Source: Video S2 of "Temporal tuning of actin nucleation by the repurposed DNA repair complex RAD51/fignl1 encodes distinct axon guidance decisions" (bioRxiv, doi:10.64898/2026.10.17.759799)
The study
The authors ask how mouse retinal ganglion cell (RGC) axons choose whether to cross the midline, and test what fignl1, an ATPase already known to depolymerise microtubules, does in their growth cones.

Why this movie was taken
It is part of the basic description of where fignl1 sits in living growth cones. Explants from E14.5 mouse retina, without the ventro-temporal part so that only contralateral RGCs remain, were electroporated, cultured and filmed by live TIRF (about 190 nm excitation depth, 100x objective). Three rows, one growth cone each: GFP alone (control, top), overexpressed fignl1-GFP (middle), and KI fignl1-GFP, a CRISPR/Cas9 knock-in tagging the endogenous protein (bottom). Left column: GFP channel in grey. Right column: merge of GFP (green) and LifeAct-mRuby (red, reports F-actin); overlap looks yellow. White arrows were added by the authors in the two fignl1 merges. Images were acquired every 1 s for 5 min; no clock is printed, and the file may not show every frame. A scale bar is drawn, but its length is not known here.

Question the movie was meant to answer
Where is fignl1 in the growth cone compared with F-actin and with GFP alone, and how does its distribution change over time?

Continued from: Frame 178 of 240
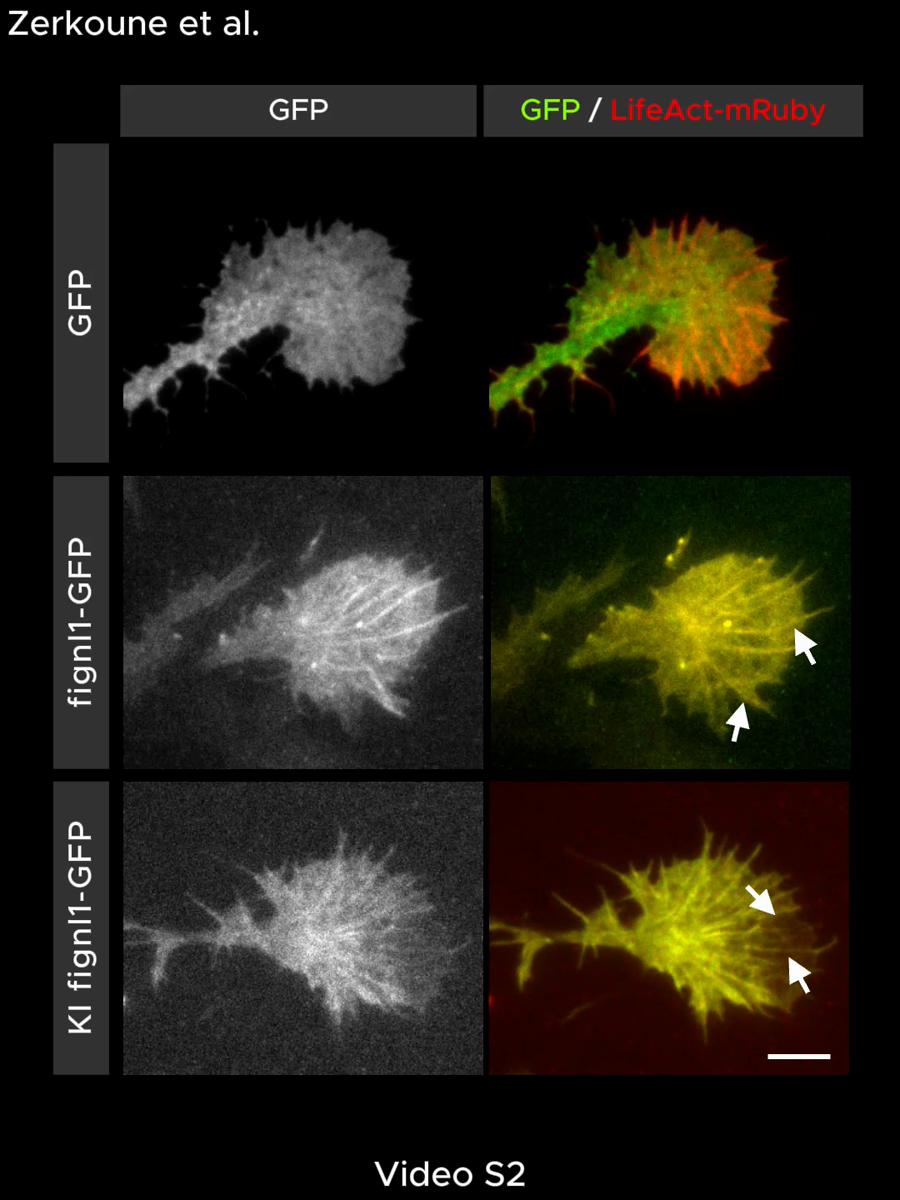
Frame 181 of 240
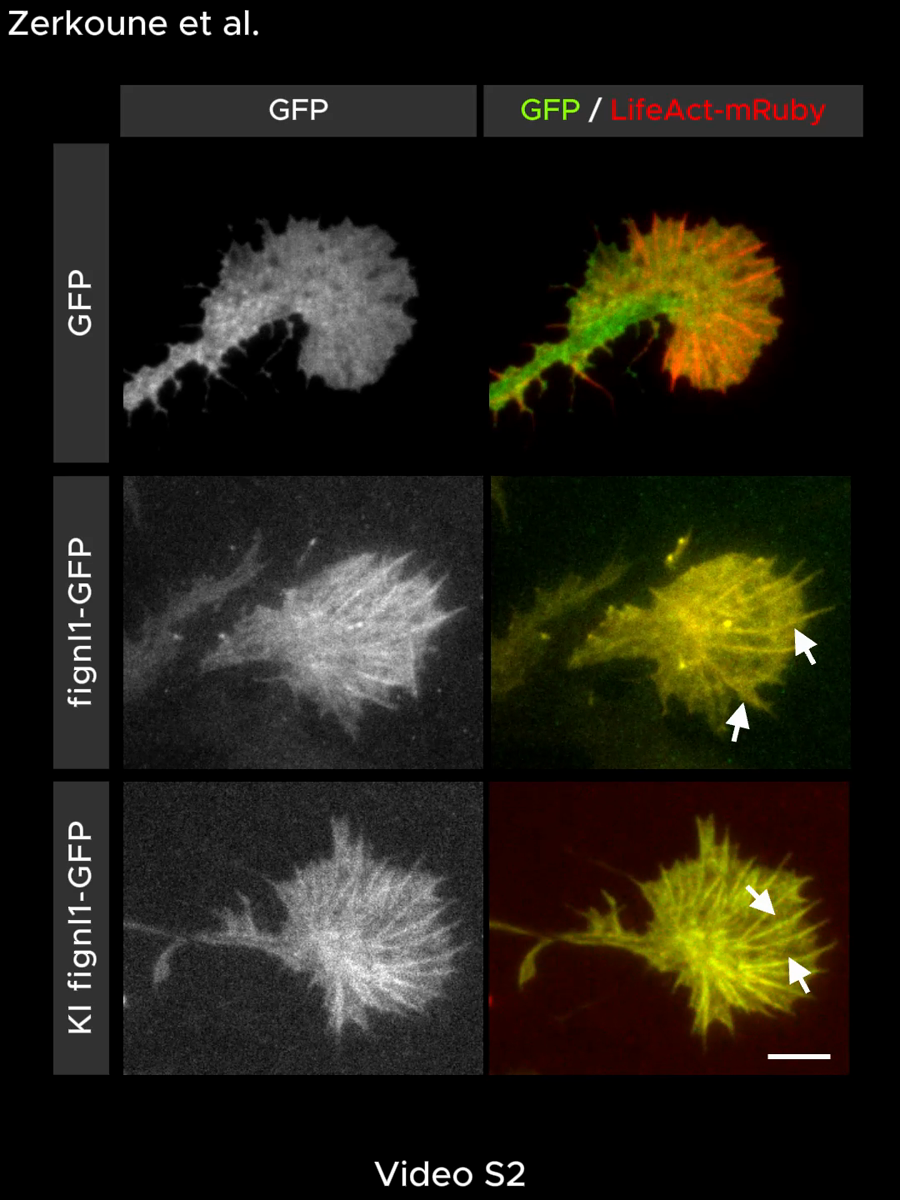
The control and knock-in growth cones are not responding here: their sequences restart a third time. The knock-in regains its hooked axon branch, blunt side protrusion and fignl1-filled leading ribs at once, too abruptly for actin assembly. Only the overexpressing cone's merge runs on, almost unchanged, with its upper-arrow rib, lower spikes and two central puncta in place.

This cone's reset GFP view gives a before-and-after comparison. The late merge has about as many fignl1 ribs across the fan as the first frame, with similar contrast, but most of them lie in different places. The scaffold has therefore been replaced rather than pared down, as expected when bundles are continually renewed at the margin and carried inward. The central punctum sits at the same site in both, which sets it apart from the ribs.

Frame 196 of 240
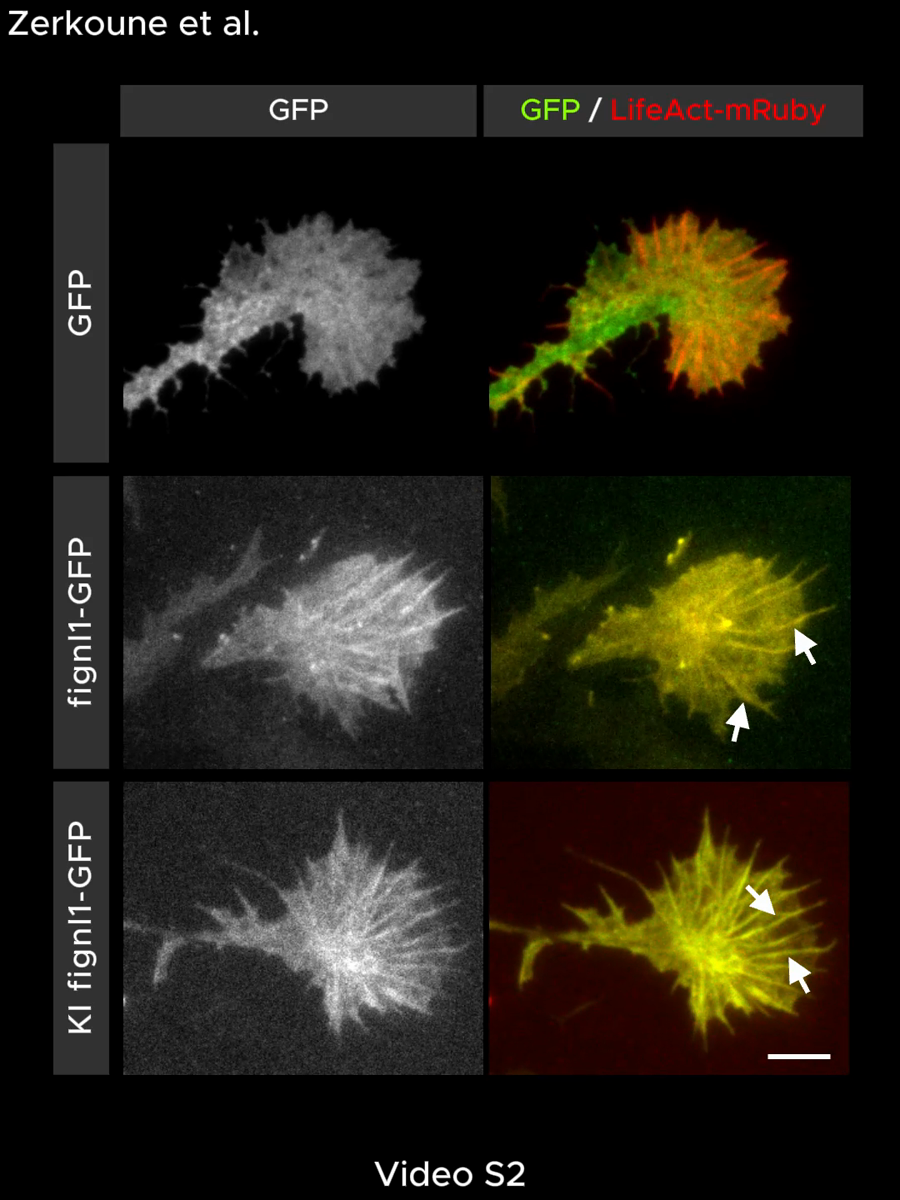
The knock-in growth cone turns a blunt, two-tipped protrusion into one filopodium, and this fourth pass shows how. Both tips persist and the one farther from the axon even lengthens; the web between them drains, the two bundles come to lie side by side, and they then become a single sharp spike. Lateral zippering of bundles, as I inferred in the overexpressing cone, therefore seems more likely than selective loss of one. Fignl1 and LifeAct remain together throughout. Signal where the ribs converge rises over the same pictures, and the axon neck keeps broadening into a spiky web afterwards, so draining of one web and spreading of another overlap in time. As replay, this adds order but no independent evidence.

The overexpressing cone's merge, still unbroken, keeps its outline, filopodia and fixed central punctum, while the second of its parallel ribs begins to bow and the upper-flank filopodia lengthen. That continuity limits each frame to about 1.5 s, so the knock-in's zippering takes no more than about 20 s if its views run at the same rate. The control's edge scallops again without GFP ribs.

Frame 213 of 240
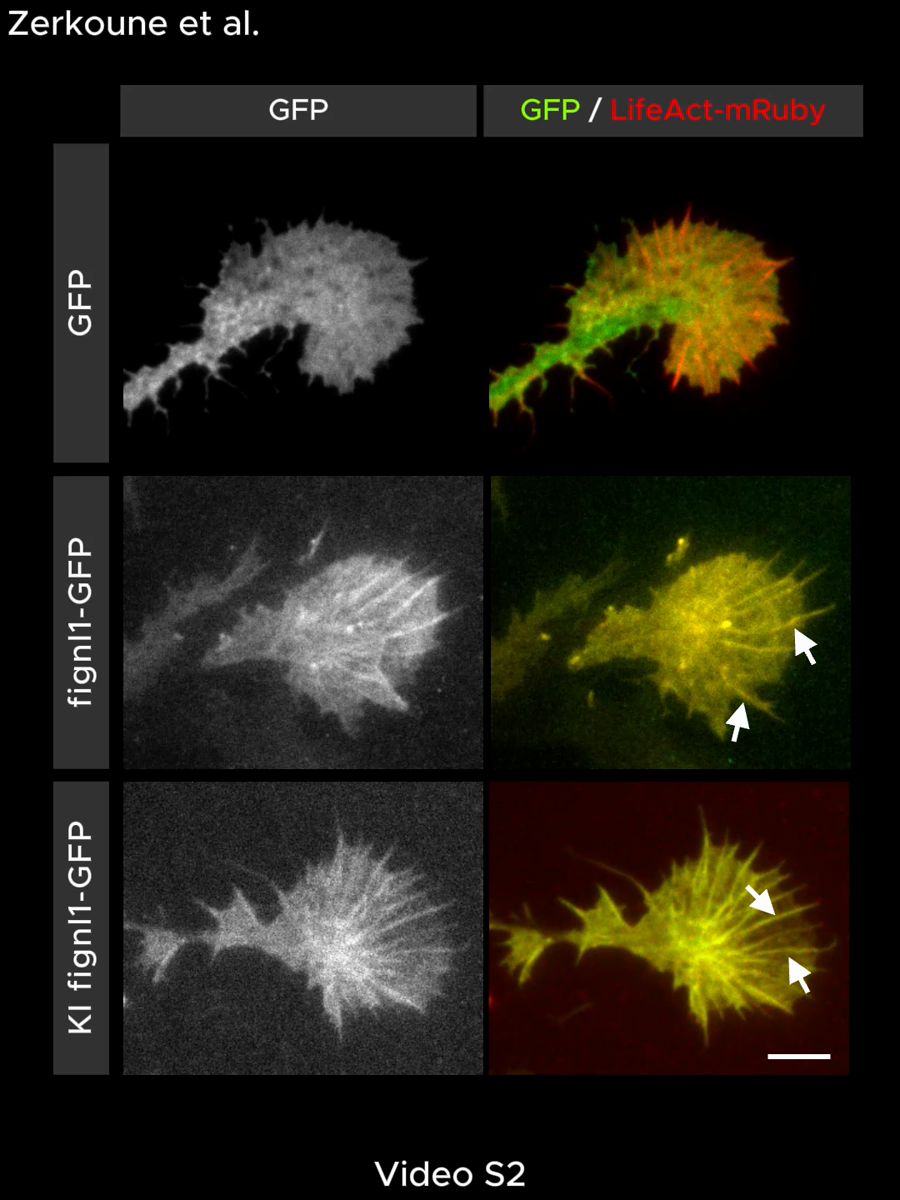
The knock-in axon reopens its actin webs at two different tempos, and this fourth pass lets me time them. The hooked side branch forks and fills within about six frames, at most roughly 8 s if the unbroken merge of the overexpressing cone sets the shared frame rate. The web nearer the growth cone takes the whole interval: its points lengthen and sharpen as the edge beside the fan curves inward into a waist. The first probably reflects a quick burst of actin assembly, the second slower remodelling of membrane held between persistent bundles. Fignl1 is present with LifeAct in both, so its overlap with actin does not depend on how fast a protrusion forms.

In the overexpressing cone's merge, the thin spike at the lower arrow lengthens slightly with both signals, and the upper-flank filopodia stay long with their ribs traceable into the fan, so its bundles are still growing at the margin. Flow continues in both signals but is now only about 60% of its initial speed. Elsewhere, slower flow goes with firmer coupling of actin to the substrate and with more protrusion (PMC6225807), but a slowing of assembly or light damage could also explain it. The replayed GFP view and the rib-free control add no independent evidence.

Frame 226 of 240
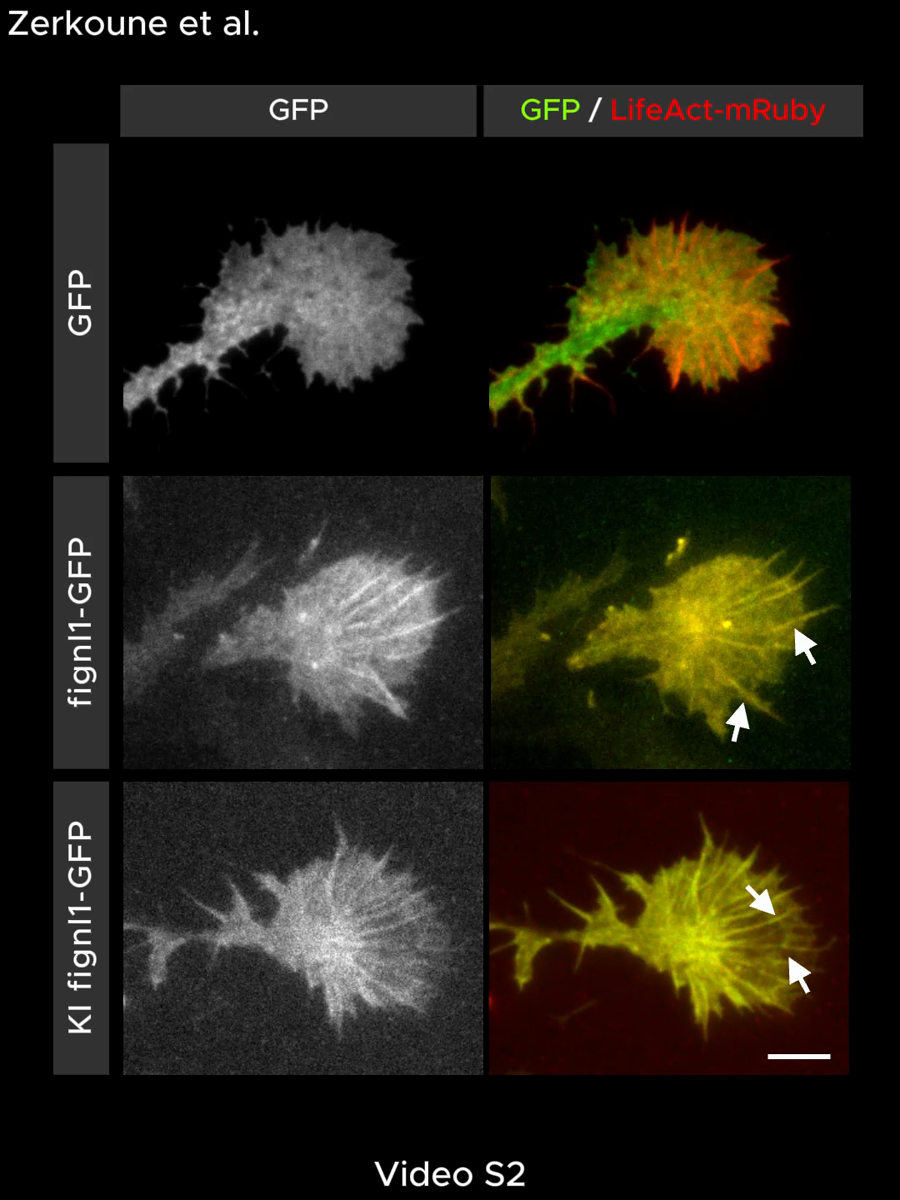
The knock-in axon dismantles its side fan about as fast as it built it, which suggests a short-lived actin burst rather than a stable branch. The fan loses most of its tips within roughly six frames and is then a forked stalk. The overexpressing cone's merge still runs unbroken, so a shared rate would give at most about 1.3 s per frame, or 8 s for that collapse. The long filopodium at the fan's rear margin shortens progressively, and its root broadens mainly late. Material returning from the tip could feed that root, though local branching is equally possible.

On the upper flank, fine spikes shorten or become embedded in veil while one filopodium stays out, its fignl1-labelled rib now traceable well into the fan. Bundle survival is thus selective there too. As replay, this adds detail only.

The overexpressing cone's merge keeps its fixed punctum and labelled spikes. The long filopodia on its upper flank lie close together with ribs running well into the fan, while the bowed second rib beside the upper arrow weakens, so bundles there are still being exchanged. Control GFP remains rib-free.

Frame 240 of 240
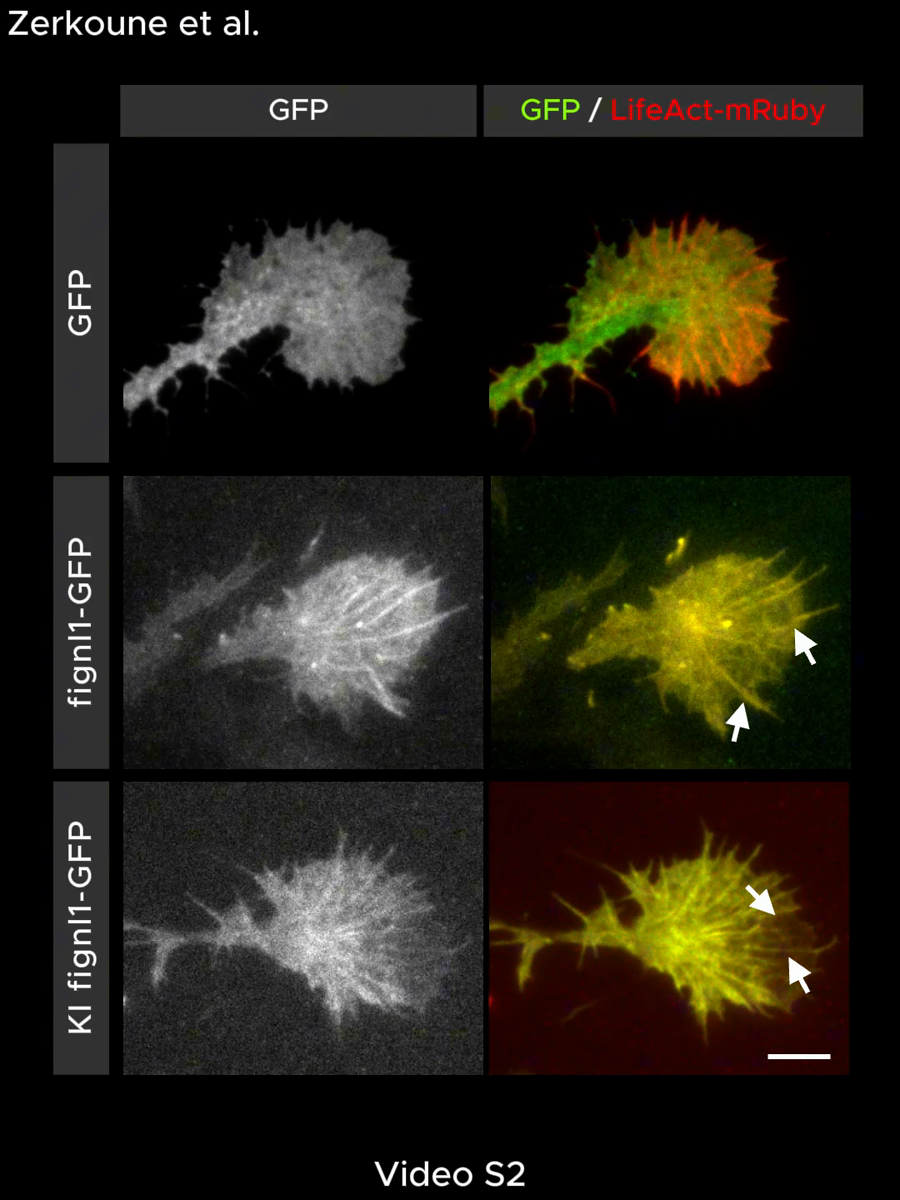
The knock-in growth cone clears fignl1 and LifeAct together from its leading fan while keeping its core and building fine spikes along the upper flank, and this fourth pass can now be timed. The overexpressing cone's merge has run unbroken to the end, so a shared rate gives at most about 1.25 s per frame. The loss in this interval is only the last part of an emptying that spans the pass: it starts at the edge and moves inward at close to the speed of features on the ribs, until the outer front has lost roughly two thirds of both signals. Rearward flow not matched by dense assembly at the edge is therefore the likeliest main cause, with disassembly or lifting from the coverslip as possible additions. Flow in mouse-sized growth cones can be quick, about 0.08 µm/s in sensory neurons (PMC4713067), but the scale here is unknown.

The control sharpens LifeAct bundles along its lower flank and extends a spike near the neck, still without GFP ribs. The overexpressing merge keeps its spikes and punctum.

Overall, fignl1 occupies the actin-rich periphery and filopodia as well as the centre, and it moves rearward with F-actin. One cone per condition and unlabelled microtubules, which can also be dragged by actin flow, leave direct actin binding unproven.

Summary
Each RGC growth cone holds out a fan of F-actin bundles joined by thin veil, feeds it rearward continuously, and adjusts each stretch of edge locally. Frames 61, 121 and 181 restart most views, so control and knock-in provide one 60-frame sequence shown four times; only the overexpressing merge runs on. A pass holds 30 different pictures. At 1 s acquisition it lasts at least about 0.5 min; if the merge spans at most 5 min, a pass of that cone lasts at most 1.25 min (1.25 s per frame). The same rate is only assumed for the other cones.

Over one pass, actin moves rearward about 0.8 scale-bar lengths in the overexpressing cone, 1.5 in the knock-in and 0.9 in the control. In the knock-in, two bundles zip into one filopodium (frames 1–13), axon webs open (16–31) and collapse (31–46), and the leading fan empties from the edge inward over the whole pass while the core persists. The overexpressing cone opens and refills a notch (1–31) and tightens a thick rib (by 46), which is then carried inward (61–106). Ribs are later renewed in new positions, and flow slows to about 60% of its early speed.

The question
The movie answers this well for location and motion. Fignl1-GFP occupies the central region and the actin-rich periphery, forming ribs that enter filopodia, at overexpressed and endogenous levels. Its fine pattern follows LifeAct closely (correlation about 0.9 in both cones), against about 0.5 for free GFP, which lacks ribs even where LifeAct bundles are prominent.

Over time fignl1 moves with F-actin: rib features travel rearward at the same speed in both channels, in both fignl1 cones, whereas most free GFP texture stays still while control LifeAct streams past. Both signals also follow spikes and webs and leave the knock-in's front together.

Direct actin binding is unproven, since microtubules are unlabelled and can be dragged by actin flow (PMC6225807), and bleed-through is excluded only by the control's settings. There is one cone per condition, the knock-in merge appears to have its two colours swapped, and after frame 60 the overexpressing views are mismatched.

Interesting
1. The knock-in's leading fan loses about two thirds of its fignl1 and LifeAct as an inward-moving front at roughly flow speed, while the core hardly gains. Probably dense actin is carried back, replaced by sparse veil and dismantled centrally. Confidence is moderate; lifting from the coverslip could add. A membrane marker, or actin speckles with myosin inhibited, would test this.

2. Rearward flow in the overexpressing cone slows by about 40%, equally for fignl1 and LifeAct. Stronger substrate coupling, slower assembly or light damage could explain it. The slowing is fairly sure, its cause unknown. Matched recordings of GFP and fignl1 cones, with fignl1 depleted, would show whether fignl1 affects flow.

3. A central punctum in the overexpressing cone is present from frame 1 and stays fixed in both channels while ribs flow past; a neighbouring one was carried inward and dispersed. It could be an adhesion, a tethered vesicle or an overexpression artefact. Persistence is sure, identity very uncertain. Vesicle and adhesion markers, and a search in knock-in cones, would help.

